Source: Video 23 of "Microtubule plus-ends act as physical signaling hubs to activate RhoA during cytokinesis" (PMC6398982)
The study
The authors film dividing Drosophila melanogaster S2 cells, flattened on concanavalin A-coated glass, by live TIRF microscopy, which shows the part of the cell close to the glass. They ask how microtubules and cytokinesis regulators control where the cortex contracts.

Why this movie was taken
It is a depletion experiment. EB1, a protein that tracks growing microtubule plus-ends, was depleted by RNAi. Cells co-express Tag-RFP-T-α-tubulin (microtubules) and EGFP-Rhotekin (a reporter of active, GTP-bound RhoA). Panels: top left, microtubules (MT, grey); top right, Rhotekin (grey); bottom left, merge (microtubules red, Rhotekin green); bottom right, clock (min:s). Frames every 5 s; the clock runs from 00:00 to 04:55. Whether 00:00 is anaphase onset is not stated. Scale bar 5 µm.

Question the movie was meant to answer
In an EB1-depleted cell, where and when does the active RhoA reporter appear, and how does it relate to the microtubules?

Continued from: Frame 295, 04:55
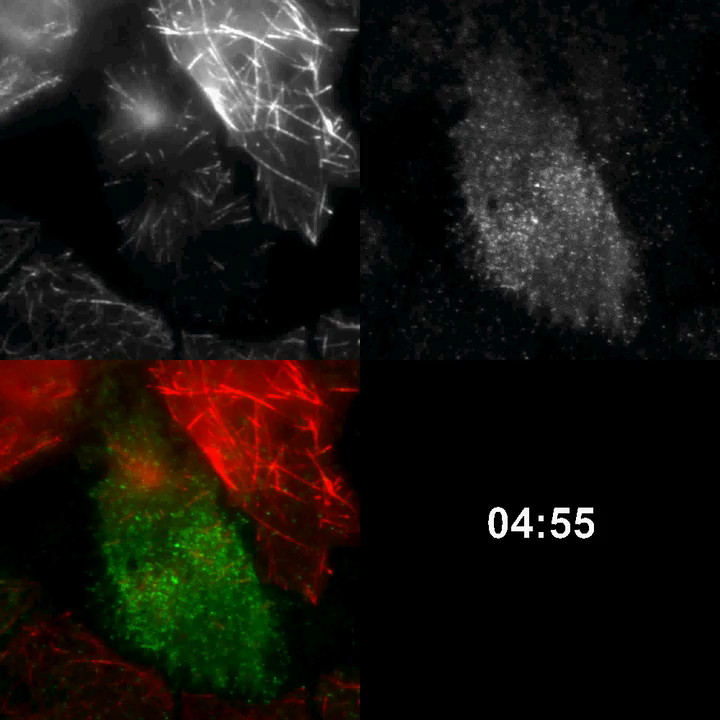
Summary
Dividing animal cells activate RhoA through Ect2 (Pebble in flies) at the equator, partly under microtubule control, to build the contractile ring. Here, active RhoA is already spread over the basal cortex at 00:00 and densest in a central zone about 7 µm long. That width does not change, but the zone's contrast with the cell's ends rises from about 1.8-fold to about 2.5-fold by 03:20. Total Rhotekin falls steadily, probably by bleaching. A bias toward the large neighbour strengthens at 01:30 to 01:50 and again around 02:45 to 03:25; from about 03:30 two patches are of similar strength and stay so to the end. Microtubules rearrange within about 30 s, whereas many Rhotekin puncta stay in place for a minute or more. The narrow-end aster bundles by 02:55, splays by 03:25, loses many rays by 04:15, and its centre shifts about 1.5 µm toward the narrow end between 02:50 and 04:55. A second pole probably lies deeper at the broad end. Several one-frame losses of tubulin signal (such as 00:45, 01:20 and 04:30) are imaging effects. The outline changes only slightly, with no narrow band or clear furrow.

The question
In this EB1-depleted cell, active RhoA is present from the first frame and stays in a broad zone over the mid-cell microtubules (00:00 to 04:55). It does not build up at the cell margins, where astral tips end, or along the aster at its densest (02:55). In another movie of the study, a control cell with the same markers (Video 7), Rhotekin at the margins rises from about 0.7 to 1.2 times the interior by 02:28 after anaphase onset, and an equatorial zone is visible by about 05:30 to 06:30. Here the margin stays near 0.7 throughout. The cell therefore lacks the early tip-associated patches but keeps a central bias, which fits EB1 being needed for activation at cortical tips more than for a midzone signal. The missing narrow band is weaker evidence, since the movie lasts under 5 min, anaphase onset is not stated, depletion is not measured, and these are single cells.

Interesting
1. Astral and mid-cell microtubules differ in their association with active RhoA. In another EB1-depleted cell of the study (Video 22), the centralspindlin subunit MKLP1 still gathers in a band across mid-cell, so a midzone supply could sustain the central zone here; polar cortex may also be less responsive. I am fairly sure of the difference and unsure of the cause. Filming MKLP1 with Rhotekin in the same EB1-depleted cell, then inhibiting Aurora B, would test this.

2. The central zone could be early equatorial activation or left over from mitosis. In human cells Ect2 activates RhoA from prophase to drive rounding, before RacGAP1 moves it to the midzone at anaphase (PMC3763371). Long-lived puncta and a fixed dimmer gap could also reflect glass contact. An MKLP1-depleted cell (Video 26) shows a more even signal, which favours real equatorial bias; my confidence is moderate. A membrane marker for ratio imaging and a chromosome marker for anaphase onset would separate these.

3. The narrow-end pole moves away from mid-cell while the cortical puncta stay put. Spindle elongation would explain this, and so would a tilting spindle. I am fairly sure of the movement and unsure of the mechanism. Centrosome markers filmed in three dimensions, with and without EB1, would test this.

